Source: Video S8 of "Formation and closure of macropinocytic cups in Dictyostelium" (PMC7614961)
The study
The authors use lattice light-sheet microscopy and custom 3D image analysis to follow macropinocytosis, the uptake of droplets of medium into large vesicles, in living Dictyostelium amoebae. They map signalling lipids and the cytoskeleton in the cups that form at the cell surface around patches (domains) of the lipid PIP3.

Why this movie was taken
It belongs to a set in which single PIP3 domains were tracked individually and measured over time. An Ax2 (axenic laboratory strain) cell expresses reporters for PIP3 (PkgE-PH-GFP, green) and F-actin (lifeAct-mCherry, magenta). Top: fluorescence, maximum-intensity projection in x and y. Middle and bottom: the computed surface of the PIP3 domain alone, cut out from the segmented cell and seen from two directions (x-y and z-y axes); the paper does not explain the colour of this surface. Only domains on the plasma membrane are segmented, not detached vesicles. The clock runs from 0 to 181 s, 64 frames, about 2.9 s apart. The scale bar length is not printed; the related figure gives 2 µm, but it is unsure whether this applies here.

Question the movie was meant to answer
How do the area, outline and depth of a single PIP3 domain, and the F-actin near it, change over time?

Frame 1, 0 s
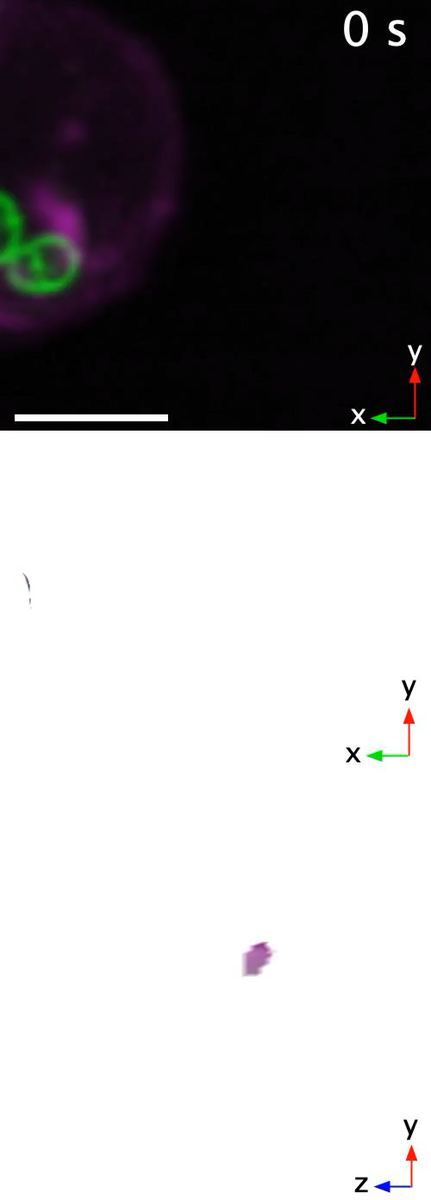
This Dictyostelium amoeba feeds by macropinocytosis, wrapping plasma membrane around droplets of medium. From earlier work, active Ras and PI3-kinases build a PIP3 patch in the membrane, and SCAR/WAVE and Arp2/3 drive actin polymerisation at its edge, raising a ruffle around a PIP3-rich floor. The cup then closes and the vesicle pinches off. Ax2 lacks the RasGAP NF1, so its Ras patches and cups are large. PkgE-PH-GFP reports PIP3 and lifeAct-mCherry reports F-actin; the experiment follows one domain to ask how its spread, outline and deepening relate to actin.

The tracked domain is now very small, and it lies on a dense F-actin patch inside the projected outline. It may be newly formed, because cups arising de novo first appear as small PIP3 concentrations at a site of actin polymerisation (PMC7616836). It could also be a fragment or remnant of an earlier cup, since most cups in axenic cells arise by splitting (PMC5154761). Edge-on it is a thin, slightly curved sliver, so the membrane there is nearly flat and no cup exists yet. The cell's rounded margin carries only a thin F-actin cortex, without obvious protrusion or strong PIP3.

The bright PIP3 rings beside the patch are probably recently internalised macropinosomes that still hold PIP3. They have no evident F-actin coat and are absent from the segmented surface, although a projection could also show a cup end-on.

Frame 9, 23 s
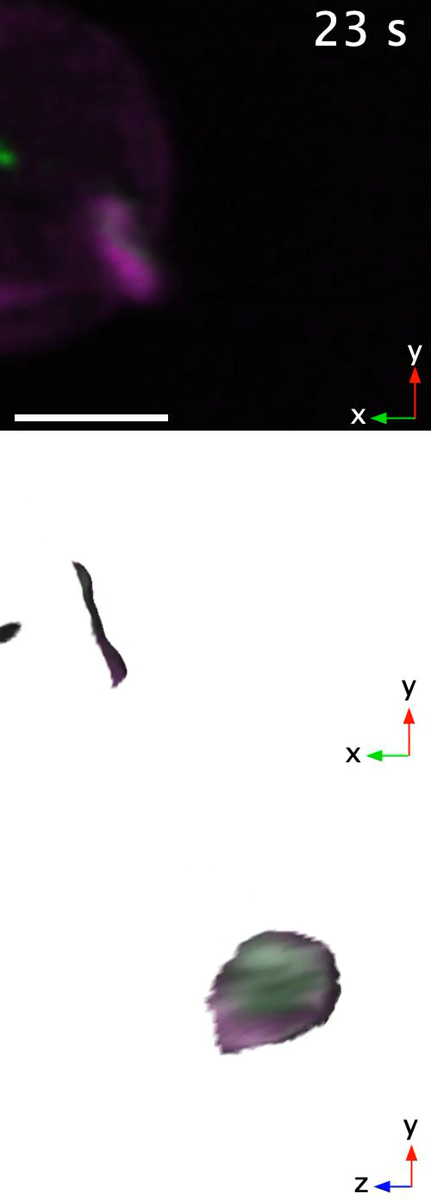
The PIP3 domain has established itself and expanded, but has not yet become a cup. It stays tiny until 2 s, is a large, ragged sheet by 8 s, then trims to a compact, rounded patch by 11 s and keeps roughly that size. So rapid spreading gives way to a stable outline, although segmentation may exaggerate the jump. Edge-on, the domain remains a thin, gently bent sheet.

The F-actin patch on which the domain began lengthens into a dense band along it and pushes the cell margin out slightly at one end, probably the start of a ruffle. If the surface shading reflects the two reporters, PIP3 now dominates the middle and F-actin the rim, as expected of a cup template.

The PIP3 rings give way to scattered spots and nearly vanish while this F-actin stays, so the F-actin belongs to the new site and not to the vesicles. The fading is consistent with phosphatases removing PIP3 from internalised macropinosomes, though some may have left the view.

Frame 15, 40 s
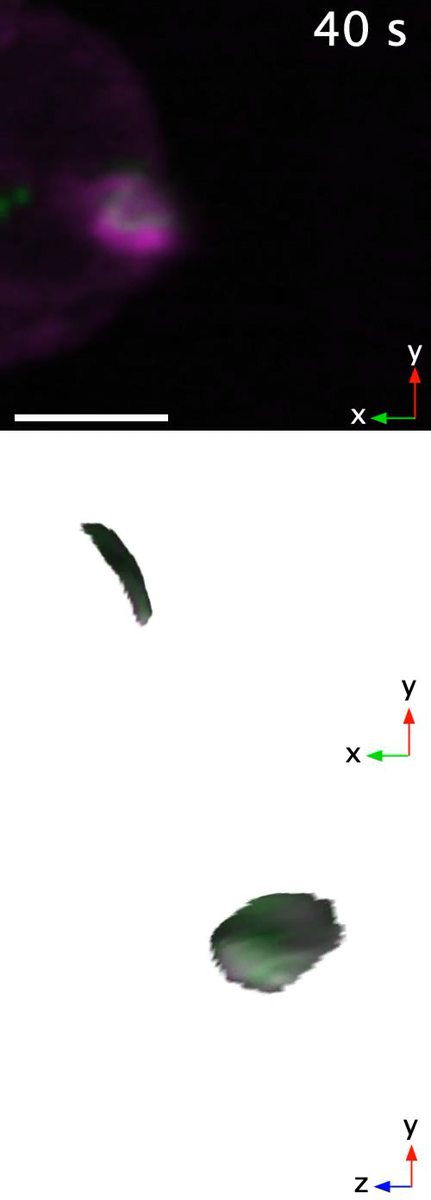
The PIP3 domain contracts and then regrows, so the stable outline I described was only a pause. Its surface shrinks to well under half its area by 28 s, is irregular and twisted at 31-34 s, and is a rounded patch again by 40 s, still somewhat smaller than at 23 s. Such reversals fit a patch balanced between PI3-kinase activity and PIP3 removal, although weak signal near the segmentation threshold could exaggerate them.

Meanwhile F-actin gathers from an elongated band into a compact knob that pushes out the cell margin, with a bent PIP3 line embedded in it. The actin is therefore probably folding or raising the membrane locally. By 40 s the segmented sheet bows gently outward with the cell surface, so it shows no deep cup; a small fold might be missed. If the shading reports the two markers, the F-actin-rich edge has faded, so a continuous actin rim is not yet established.

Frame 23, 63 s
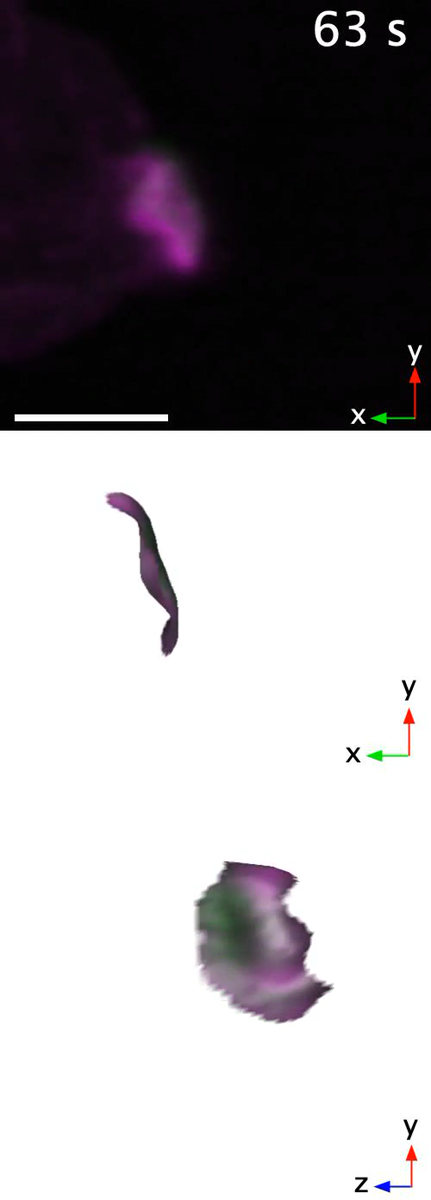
The PIP3 domain resumes growth and F-actin spreads with it, so the site becomes a broad, actin-backed protrusion rather than a closing cup. After a brief indentation at 43 s, the domain recovers by 48 s and lengthens mainly along the cell margin. By 60 s its area is roughly half again that at 40 s. F-actin extends from the knob into a band along the protruding front, densest at one end.

If the shading reports the markers, F-actin enrichment reappears at two opposite edges from about 48 s, then reaches inward, leaving PIP3 dominant on one flank. Actin polymerisation is therefore probably uneven, pushing some edges before a complete ring forms. Edge-on, the sheet now undulates but encloses no hollow, so the bent PIP3 line I took for folding did not deepen into an evident cup.

The notch at 63 s could be local PIP3 loss, but the earlier indentation healed, so it may be transient or a threshold effect.

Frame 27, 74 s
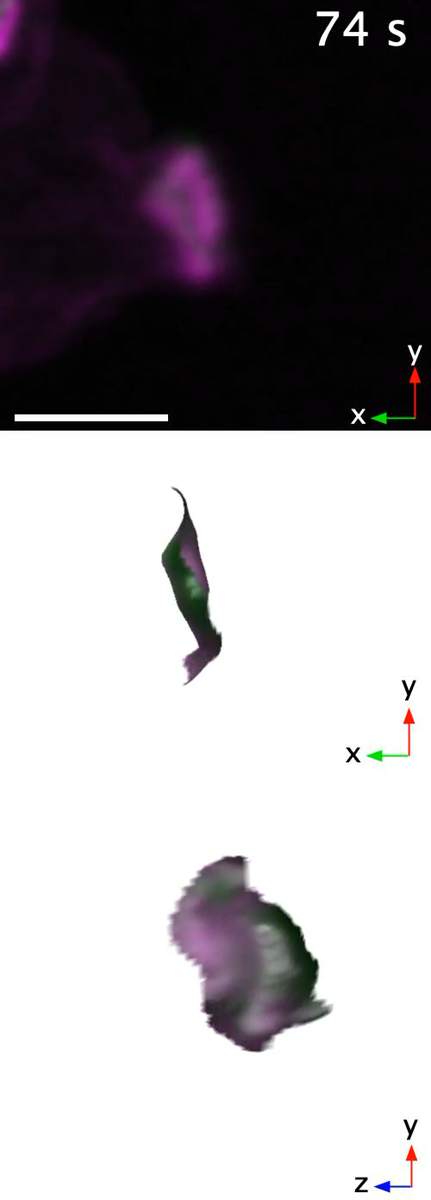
The PIP3 domain begins to bend into what may be a shallow trough while the actin-backed protrusion carries it further from the cell body. The protrusion advances steadily and the cell margin tapers behind it into a broad neck, so actin polymerisation is still pushing the whole site outward. F-actin, earlier densest along one side, now outlines a dimmer centre with mixed PIP3 and actin signal, probably actin-rich walls around a PIP3 floor, although a projection could superimpose separate folds.

Edge-on, the sheet widens at 74 s and exposes part of its face, the first hint of depth, but one frame cannot establish a cup. The 63 s notch fills by 66 s, so it was transient. The domain's drop in area at 69 s reverses by 72 s without matching loss of fluorescence, suggesting a threshold effect.

If the shading reports the markers, PIP3 dominance switches flanks between 69 and 72 s, so actin enrichment remains uneven and mobile. A separate F-actin-rich site also appears elsewhere on the cell.

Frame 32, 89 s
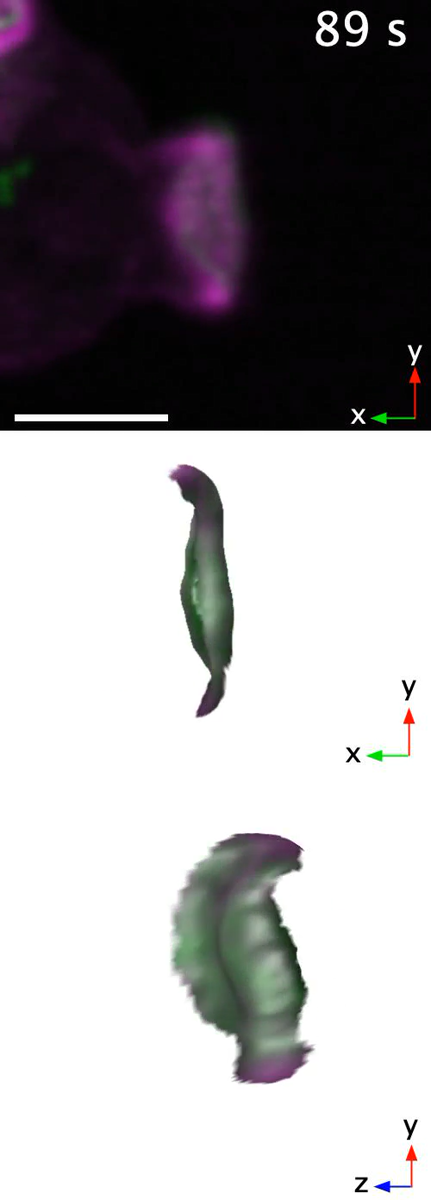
The PIP3 domain stretches into an elongated trough-like sheet as its F-actin gathers at the two ends, so the site is starting to look like a cup with a floor and a partial rim. After a brief shortening at 80 s, the domain lengthens steadily to about a third longer by 89 s, and the protrusion flares beyond its neck. A lengthwise crease persists and sharpens from 83 s, and the sheet occupies more depth edge-on. This strengthens the hint of depth at 74 s, although the view cannot settle whether the crease is a furrow or a ridge.

F-actin is now brightest at both corners of the flare, with mixed PIP3 and actin between them. The surface shading agrees, its ends actin-like and its middle PIP3-like, which supports reading it as the reporters. Actin polymerisation is therefore probably driving the ends apart, but the long sides lack an obvious continuous rim.

PIP3 spots without evident F-actin inside the cell are probably internal vesicles.

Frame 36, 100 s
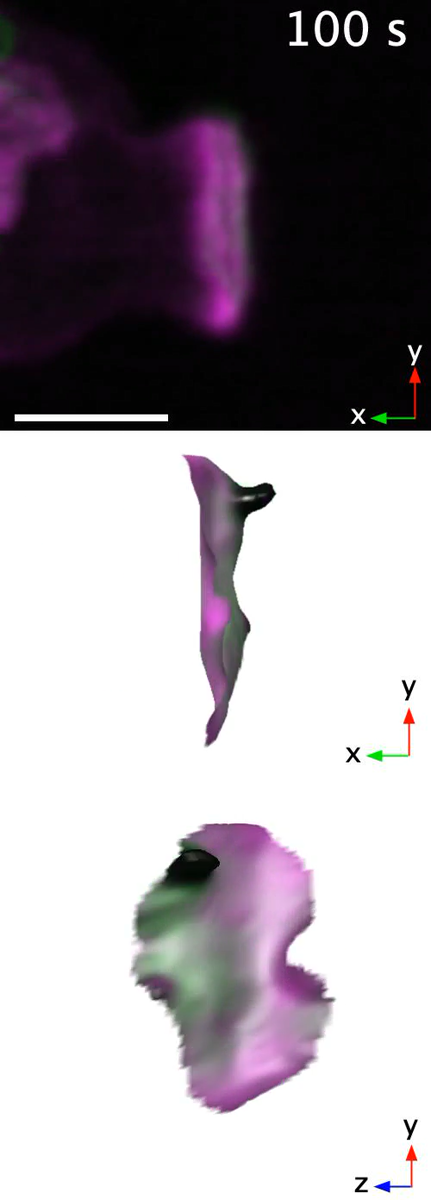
The PIP3 domain widens into a flatter sheet and F-actin spreads along one of its long sides, so the site gains rim-like actin but loses some of the trough shape. By 92 s actin enrichment extends from the ends along this side; by 95 s it links them and persists through 100 s, while PIP3 dominates the opposite flank. The actin edge seen on the surface is therefore about half a ring, as if polymerisation is filling in between the corners.

In projection, the bulging floor narrows into a straight band and the front lengthens by nearly a fifth. Two roughly parallel lines mark the band's edges, each carrying both signals: the line toward the cell body is richer in F-actin and the outermost one richer in PIP3, though it also has F-actin. The lengthwise crease fades too, so the trough I favoured at 89 s was probably shallow or a passing fold.

The spike at 100 s has no matching fluorescence and is probably a segmentation error.

Elsewhere on the cell, the F-actin-rich site first seen at 74 s has become a PIP3 ring in a thick F-actin coat. The coat falls to background by 97 s while the ring stays bright, as expected of a macropinosome that has just been internalised and is shedding its scaffold. A separate folded region rich in F-actin with some PIP3 spreads beside it from 92 s, possibly another ruffle or cup.

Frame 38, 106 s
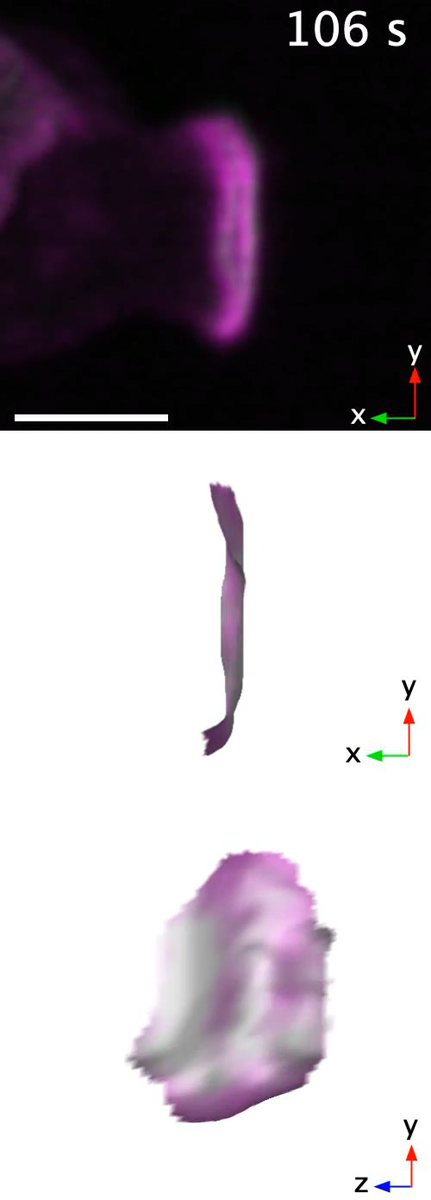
F-actin now builds up on the side of the domain that had been mainly PIP3, so the half-ring of actin described at 100 s is becoming more even, though still not a clear complete rim. In projection, the outermost of the two actin lines, the weaker one at 100 s, overtakes the inner line by 103 s and is clearly the brighter by 106 s, with mixed PIP3 and actin signal between them. The surface agrees: the PIP3-dominant flank turns balanced while both ends stay actin-rich. Probably polymerisation is strengthening along the second long side, but actin assembling beneath the whole sheet would look similar.

The domain itself does not deepen. Edge-on it is flatter in the middle by 106 s, with its ends bending back toward the cell body, so it caps the protrusion. The protrusion advances somewhat faster than over the previous interval, as the front's actin strengthens. The side notch fills by 103 s and the spike vanishes, supporting a segmentation error. The segmented domain shortens a little at 106 s without a matching loss in the fluorescent front, so this is probably a threshold effect.

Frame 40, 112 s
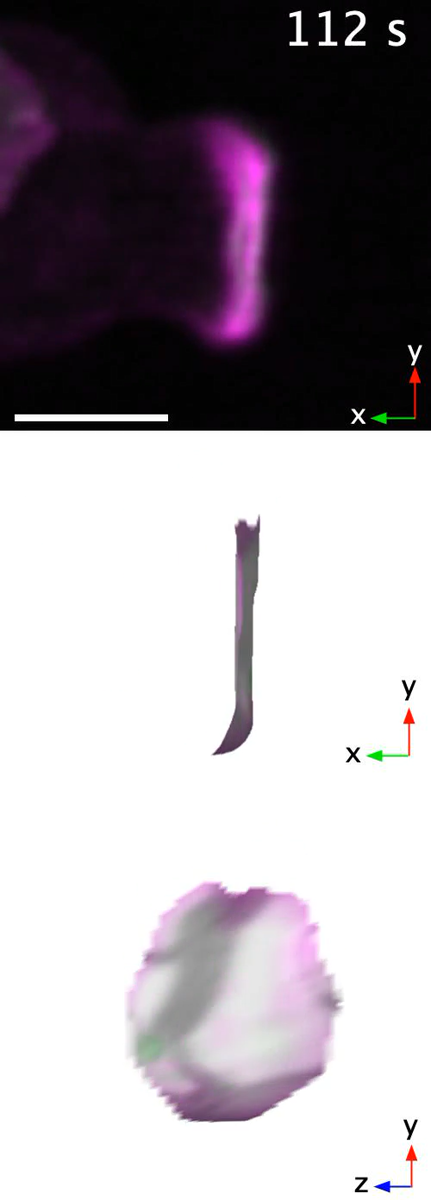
The PIP3 domain rounds out and sorts into a more even centre with F-actin toward its edges, the clearest approach yet to a cup template. By 109 s the actin-rich streaks crossing its middle have mostly cleared. At 112 s, if the shading reports the markers, actin enrichment follows both ends and much of both long sides, though it is thin and patchy on the formerly PIP3-dominant side. A small PIP3-rich spot interrupts the rim there, smaller than at 109 s. Polymerisation is therefore probably becoming confined to the perimeter, which weakens the idea of actin assembling beneath the whole sheet; the two actin lines have merged into one continuous band in projection, which could be the side rims superimposed.

The domain widens across its short axis, and the protrusion keeps advancing at about the pace of the previous interval. Edge-on it is still nearly flat, with one end bent back toward the cell body and only a shallow oblique crease on its face, so rim organisation precedes any evident cup depth. The other end drops out of the segmentation at 112 s although F-actin brightens at that corner, so this is probably a threshold effect or local PIP3 loss rather than retraction.

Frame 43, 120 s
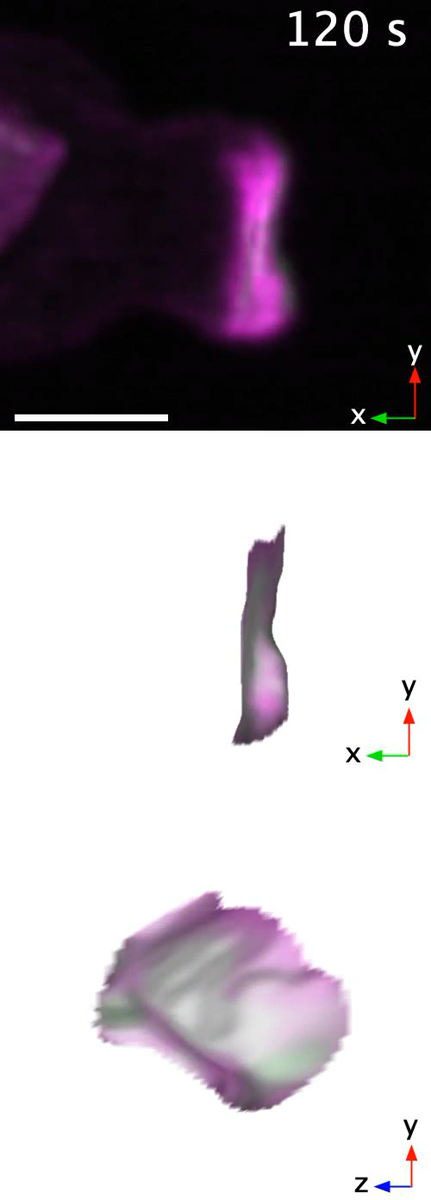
The actin-rich ends of the PIP3 domain now push ahead of its middle, so the flat cap begins to take on a cup-like hollow, the best evidence yet of real depth. In projection, the corners advance from 115 s while the centre of the front lags, leaving a clear concave edge by 118-120 s. F-actin thickens at both corners. Edge-on, the sheet roughly doubles in depth, and near the end that was bent back toward the cell body the membrane now bulges outward. Faster polymerisation at the edges than beneath the floor probably raises this uneven lip, although the shape could still be a saddle open along its sides.

The domain shortens slightly between these ends but lengthens across them, so it is reshaping more than growing. Actin-rich creases sharpen along one side and run inward from others, while PIP3-rich patches interrupt the edge. The neat perimeter I saw at 112 s was therefore short-lived: the membrane is folding, without a smooth, continuous rim or any sign of closure.

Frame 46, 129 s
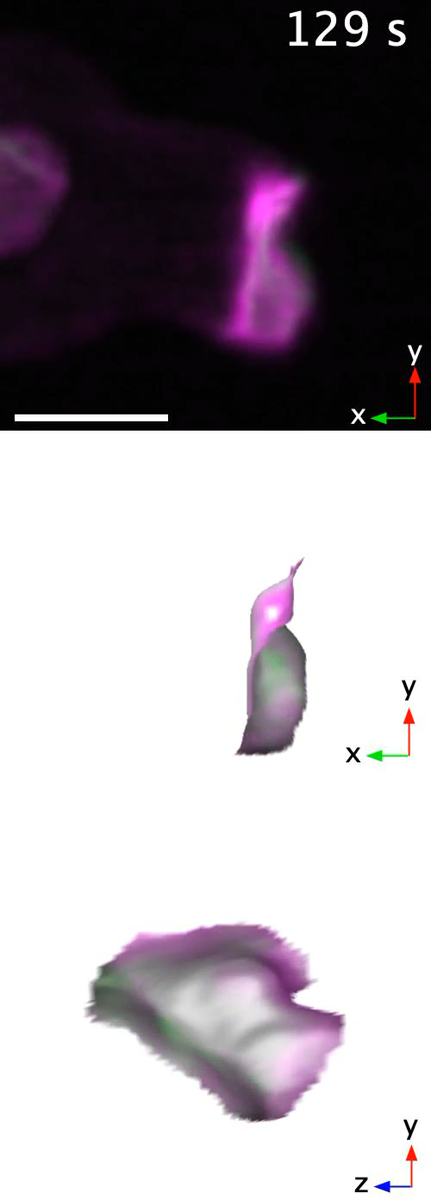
The PIP3 domain now folds into two outward-projecting lips with a cleft between them, so the site gains depth but its wall is still split. The concave front sharpens into a notch by 126 s and stays, and at 129 s a matching gap appears in the rim seen face-on. This supports a hollow that is open on at least one side, as I allowed at 120 s, rather than a complete cup.

The two lips differ. One end narrows and twists while F-actin brightens there, splitting into outward-pointing streaks by 129 s. The other swells into a broad lobe of mixed PIP3 and actin, with a dense actin line at its base. Uneven polymerisation probably raises each lip separately. The domain becomes shorter end to end but deeper, so it is still folding more than spreading. Nothing shows closure.

Elsewhere on the cell, the angular F-actin-rich region rounds up, possibly a second cup closing, though the projection cannot show whether it is sealed.

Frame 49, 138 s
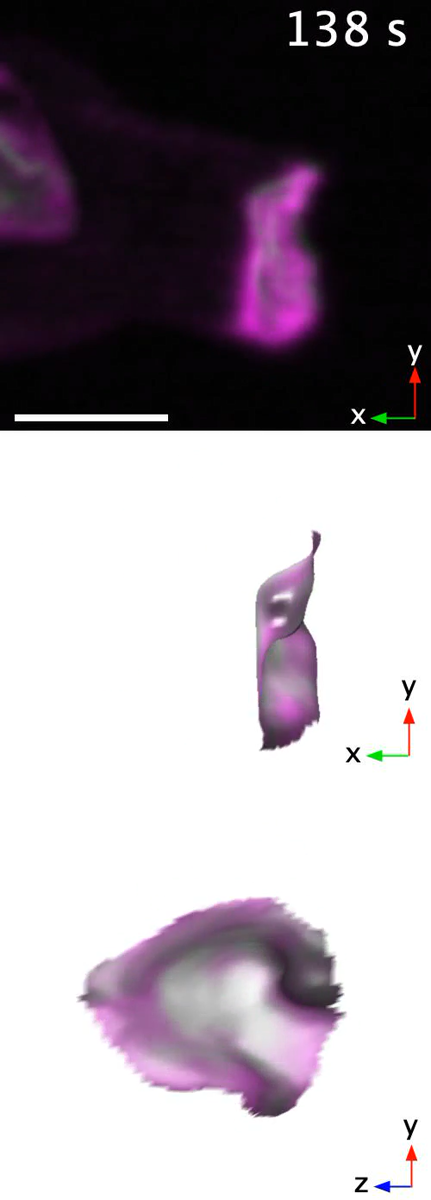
The PIP3 domain now spreads into a broader, rounder cup-like sheet with F-actin around most of its edge, the nearest it has come to a floor with a surrounding wall. The flank that had stayed PIP3-dominant gains actin-like shading and flares outward from 135 s. Across the domain, a low-signal flap extends into the gap in the rim, narrowing it unevenly by 138 s. Actin polymerisation is probably filling in the missing wall, while the bright, mixed floor shows that PIP3 persists beneath it.

In projection, F-actin brightens through the swollen lip, and a PIP3-rich line becomes clearer between actin-bright margins. The other lip grows a longer tip. The cleft between them remains, so the wall is still uneven and nothing shows the mouth closing.

The second F-actin-rich region becomes angular and elongated again around a persistent PIP3 line, so its rounding at 129 s was probably reshaping rather than closure.

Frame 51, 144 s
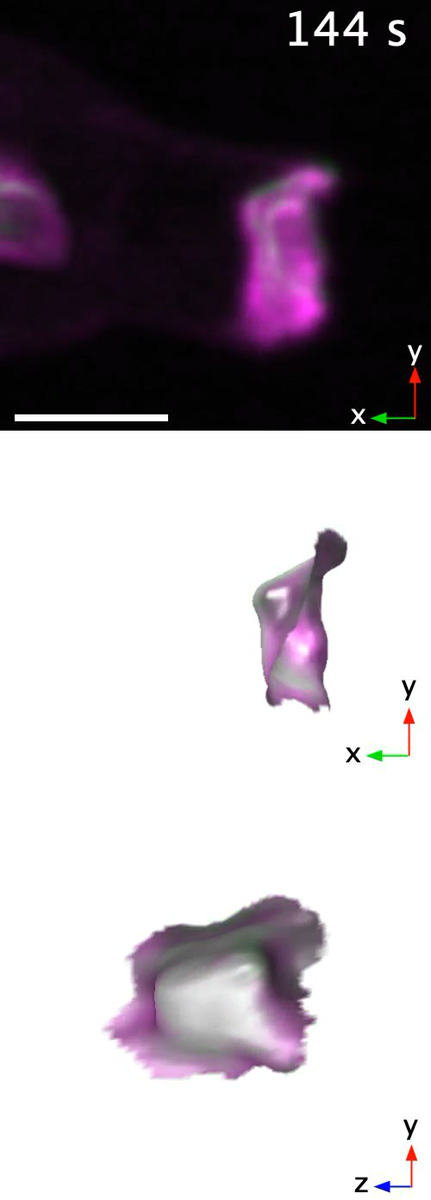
The PIP3 domain now becomes a recognisable open cup, with a broad floor and walls on all sides, though of uneven height. Its floor turns smooth and even. By 144 s the side that held the rim gap is mostly bounded by actin-like wall, low only at one corner, and the opposite wall has steepened to a sharp edge against the floor. The face-on outline shrinks by about a quarter while the domain's floor-to-tip depth grows by nearly half. Most of that gain is the lengthening tip of one lip, because the floor hardly moves and the other walls rise less. This is what actin polymerisation turning spread membrane outward into walls would produce.

In projection, the cleft between the lips largely fills as F-actin advances between them, and a PIP3 line stays at the base, probably the floor seen edge-on. The longer lip extends a widening, outward-bent tip. The opposite end drops out of the segmented domain, yet F-actin stays bright there, so this is probably local PIP3 loss or a threshold effect. The mouth remains open.

The second F-actin-rich region becomes smaller and rounder around a PIP3 arc, but it has reshaped before and is partly out of view.

